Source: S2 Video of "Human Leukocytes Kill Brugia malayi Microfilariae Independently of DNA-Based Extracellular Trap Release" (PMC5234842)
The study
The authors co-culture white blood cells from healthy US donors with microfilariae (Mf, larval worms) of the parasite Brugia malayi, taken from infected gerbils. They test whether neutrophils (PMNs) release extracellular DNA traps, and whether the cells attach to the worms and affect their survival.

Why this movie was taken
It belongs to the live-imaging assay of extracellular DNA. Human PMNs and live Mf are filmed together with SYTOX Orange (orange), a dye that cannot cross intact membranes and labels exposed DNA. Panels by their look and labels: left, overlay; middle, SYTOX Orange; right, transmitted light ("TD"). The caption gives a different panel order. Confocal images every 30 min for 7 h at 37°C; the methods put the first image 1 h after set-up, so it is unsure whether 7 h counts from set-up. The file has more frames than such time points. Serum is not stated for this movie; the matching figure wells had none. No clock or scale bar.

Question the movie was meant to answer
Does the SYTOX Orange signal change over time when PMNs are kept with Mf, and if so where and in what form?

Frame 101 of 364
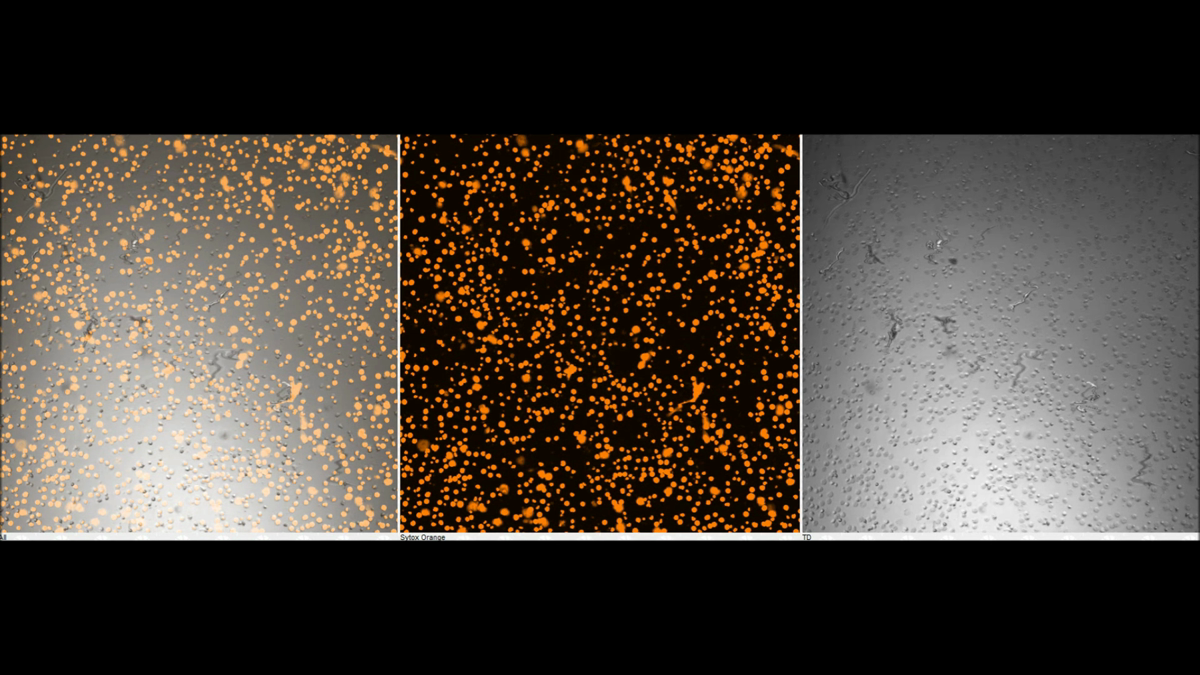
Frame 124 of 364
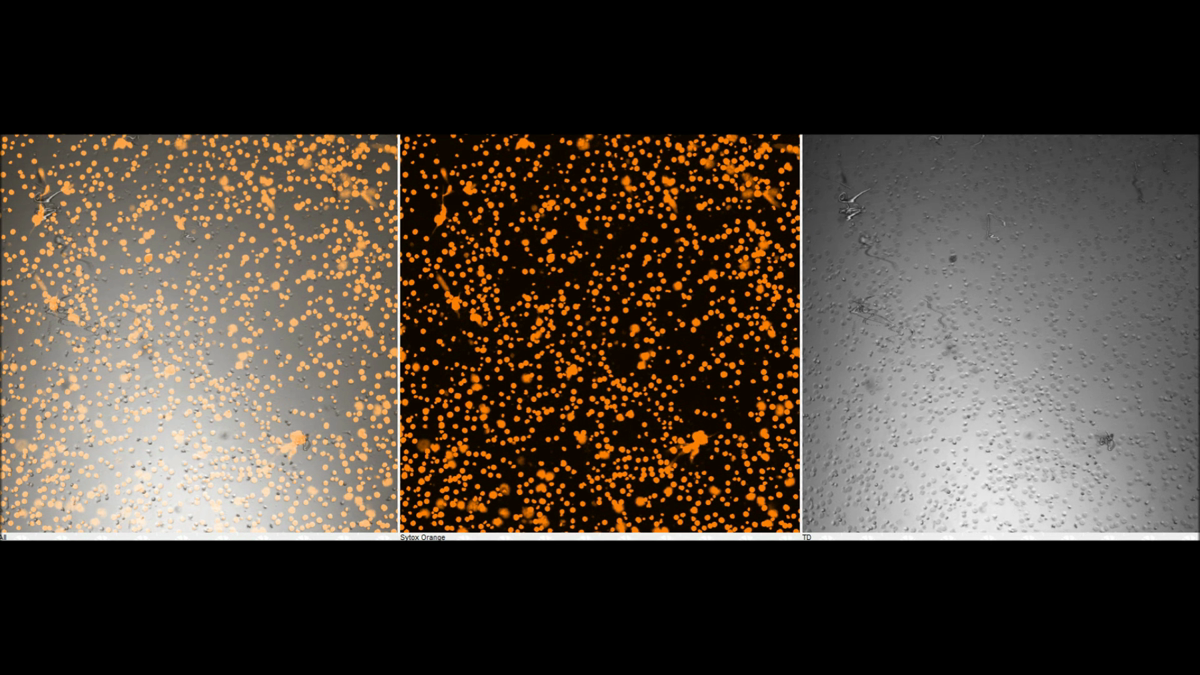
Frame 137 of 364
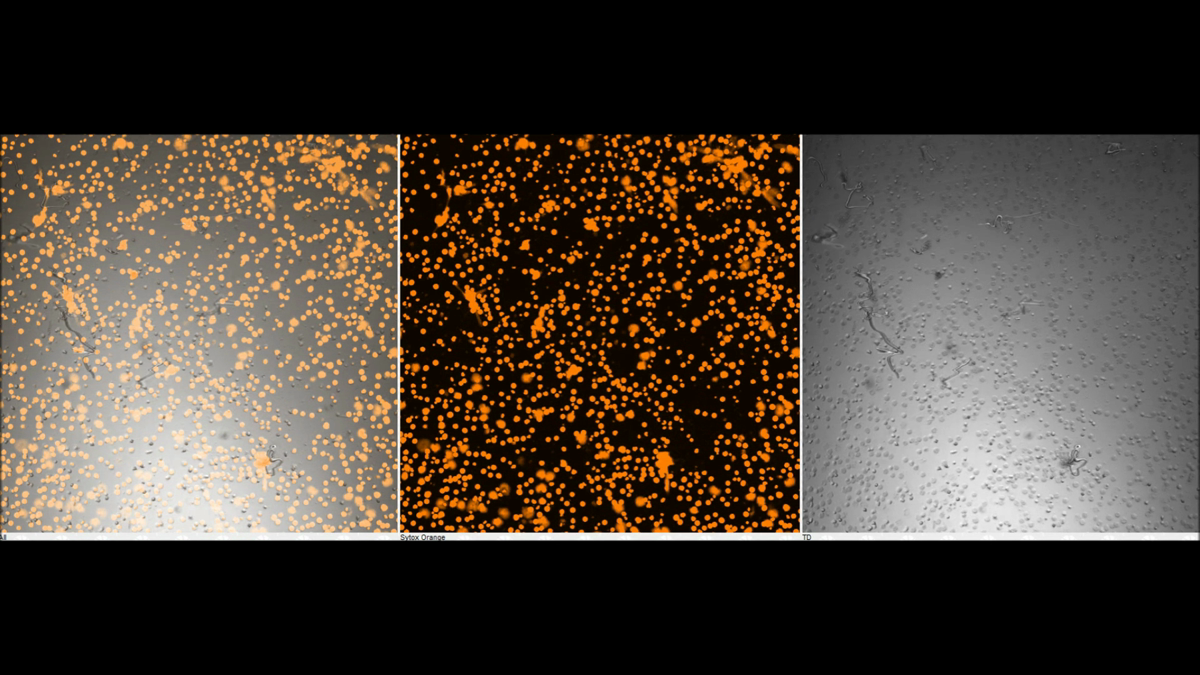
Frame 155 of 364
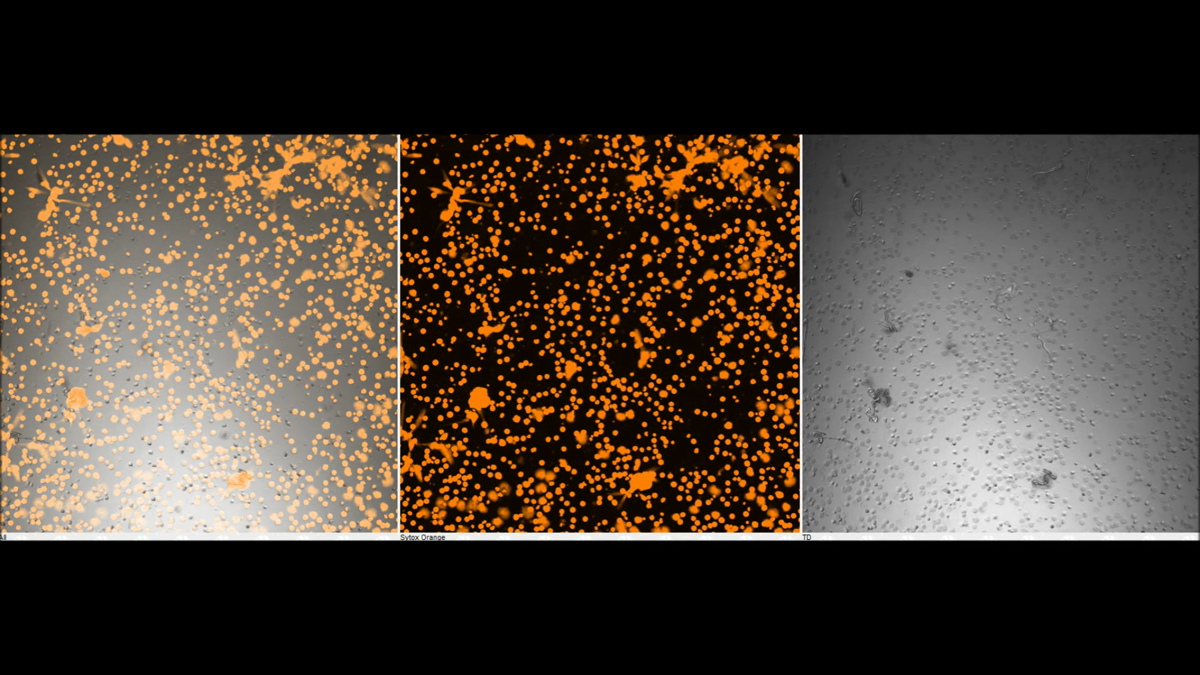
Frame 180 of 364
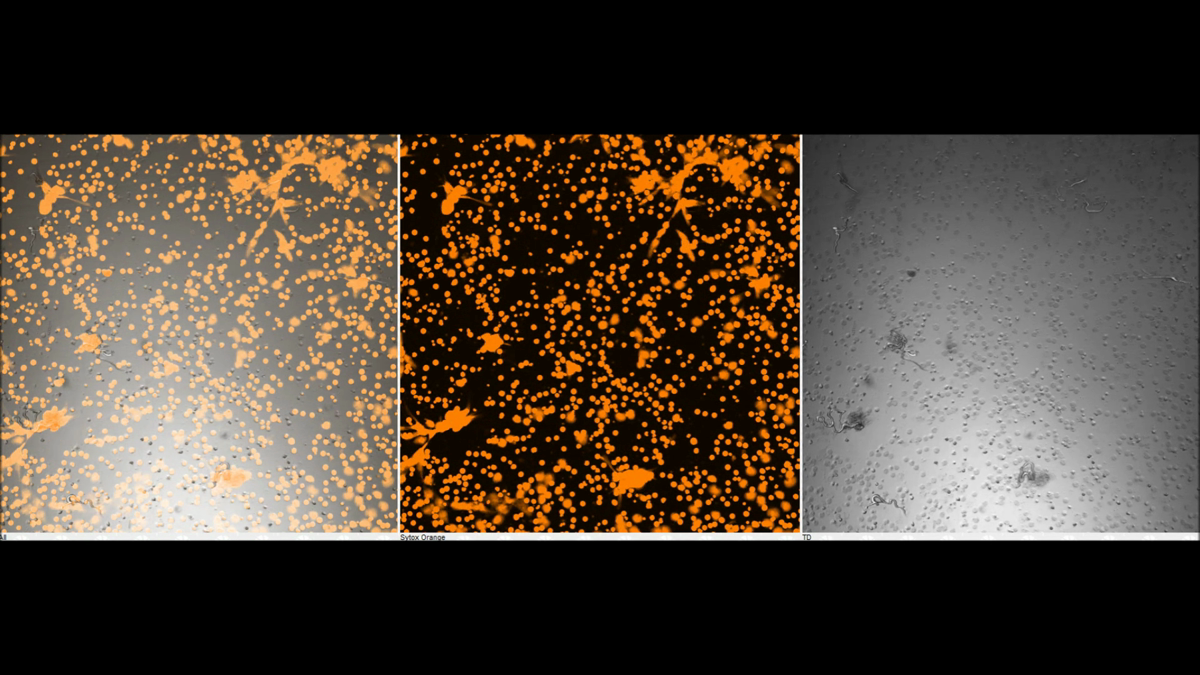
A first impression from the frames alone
Moving worms may build the extended DNA networks by collecting material already exposed. Seen: a clump and the dark worm body under it shift together (frame 125 to 135), loose labelled groups become spiky masses where worms lie nearby (frames 316, 335), and isolated labelled cells disappear beside growing bands (frame 180) while distant cells stay put. New dye entry is small by then. Inference: prey movement turns scattered DNA into trap-like webs, so web area would partly report worm motility rather than neutrophil release. Fresh release and focus changes remain possible because paths between images are hidden.

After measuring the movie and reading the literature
Wriggling worms may gather exposed DNA into clumps
In one film of human neutrophils with live microfilariae, already-stained cells disappear mostly where worms have been moving and two stained clumps shift along with attached worms, so worm movement may help build the DNA clumps, but no film with still worms exists to test cause, and fresh DNA release is not excluded.

What cannot be tested comes first: the paper has no film with paralysed, dead or no worms, and worm paths between stills are hidden. So cause is inferred. A local conservation test that could be run came out against simple local gathering.

Neutrophil DNA traps are usually read as something the neutrophil does. This one film suggests that the worm may also have a hand in their shape. It holds 30 real images on a steady stage. Early on, dye enters cells all over the field while worms roam widely, yet large aggregates pass my size test only from image 12. Two clumps of 15 final components were followed shifting with worms attached, one by about 94 px in four images; another grew in place. In S1 Video two of two clumps jiggle with their worms, but building is not seen.

The reader's cell losses are real. Labelled cells decline from 1409 to 1178; 92% of 693 losses are lasting and the cell body goes too. Loss per interval rises from 1.1% in quiet surroundings to 16.2% (of 1,202) where worms move most, and from 1.0% to 10.8% far from aggregates. Motion of the same size class removed 7 of 382 labelled cells in images 3-8 but 130 of 643 in images 11-23; it then fell to 13 of 204. Cells seem to need to change first. Looser chromatin or weaker adhesion is my inference; dimmer early cells are not ruled out.

The source of aggregate DNA is unclear. Engulfed and lost cells held more display signal than aggregates gained (8.1 against 3.4 million), but that is gross, and about 390 new peaks offset it. Growth follows engulfment (r = 0.76, partly by definition) but not loss (r = -0.07). Total signal rises 55% after image 10, contrary to the reader's 'new dye entry is small'. Aggregate blocks gain far more signal without a larger drop in cells, and the central window gains 9% late with no fall outside. Cargo from farther away, fresh release, or spreading of clipped material all fit.

The paper shows tethered worms and aggregates, not worms as builders, and measures whole-field intensity. Its DPI wells kept aggregates despite less release: compatible with gathering, but if those worms were already sluggish, against it. In Dirofilaria, dead larvae induce NETs equally but are entrapped less, the nearest precedent.

Deciding test: motile, paralysed and dead worms added to pre-labelled neutrophils with exposed DNA, beside fresh neutrophils in another colour, with fast unclipped imaging.

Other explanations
1. Worm contact triggers fresh local NET release and movement only deforms it. For: +Mf raises and DPI lowers whole-field signal; signal rises 55% after image 10, concentrated in aggregate blocks; the central window gains 9% in images 25-30 with no fall outside the aggregate. Against: labelled cells vanish along worm motion and clumps travel. About 50% as the main source; compatible with shaping by worms.
2. Neutrophil swarming. Against: 89% of labelled peaks stay put. Unlabelled swarmers not excluded. About 5%.
3. Focus, drift, bleaching or shading by a worm. Against: drift at most 0.2 px, 92% of 693 losses persist, cell texture goes in transmitted light. About 5% as the main cause; some late blurred cells are out of focus.
4. Reverse causation: clumps stick to worms and hold them, so motion marks clumps. Against: the motion effect holds >20 px from aggregates. Partly true late. About 20% as a large contributor.
5. Worms detach cells that are not incorporated. For: r = -0.07 between loss and growth, rho = 0.05. Share unknown.
6. The early/late contrast reflects dimmer early cells or less motion within the same bin, not changed chromatin. Not separated.

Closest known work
Nearest: PMC5951940 (Dirofilaria immitis, canine PMN; opened by passages). Heat-killed larvae induce NET signal like live ones but are entrapped less (52 vs 38%), and the authors say entrapment depends on motility. Same: motility matters for worm-DNA association separately from release. Left as new: following clumps in time, loss of labelled cells tied to worm motion, and dependence on prior exposure; these are from one film.
PMC4661960 (Haemonchus contortus; opened by passages): live and heat-killed larvae induce NETs equally; aggNETs with fine strands anchor larvae. Describes the reverse direction, NETs slowing worms.
PMC12592133 (S. stercoralis, macrophage traps; opened by passages): nothing on motion building traps in the passages read.
PMC6043642 (crystals, aggNETs; abstract only): neutrophil density decides NETs versus aggNETs.
PMC5282800 (lungworm larvae, snail haemocytes; abstract only).
Ten searches gave no paper saying motile parasites assemble exposed DNA into aggregates; they cover titles and abstracts of openly licensed papers only.

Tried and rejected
Motion at the cell itself was replaced by a ring, since a departing cell makes its own change. A first persistent-cell trace had n=1, redone with n=87. The labelled fraction of transmitted-light cells was uninformative. Block-level conservation failed. Threshold tracking of S1 clumps was too noisy, redone on smoothed colour. Hours and micrometres were dropped: no clock or scale bar, and 30 images rather than about 15.

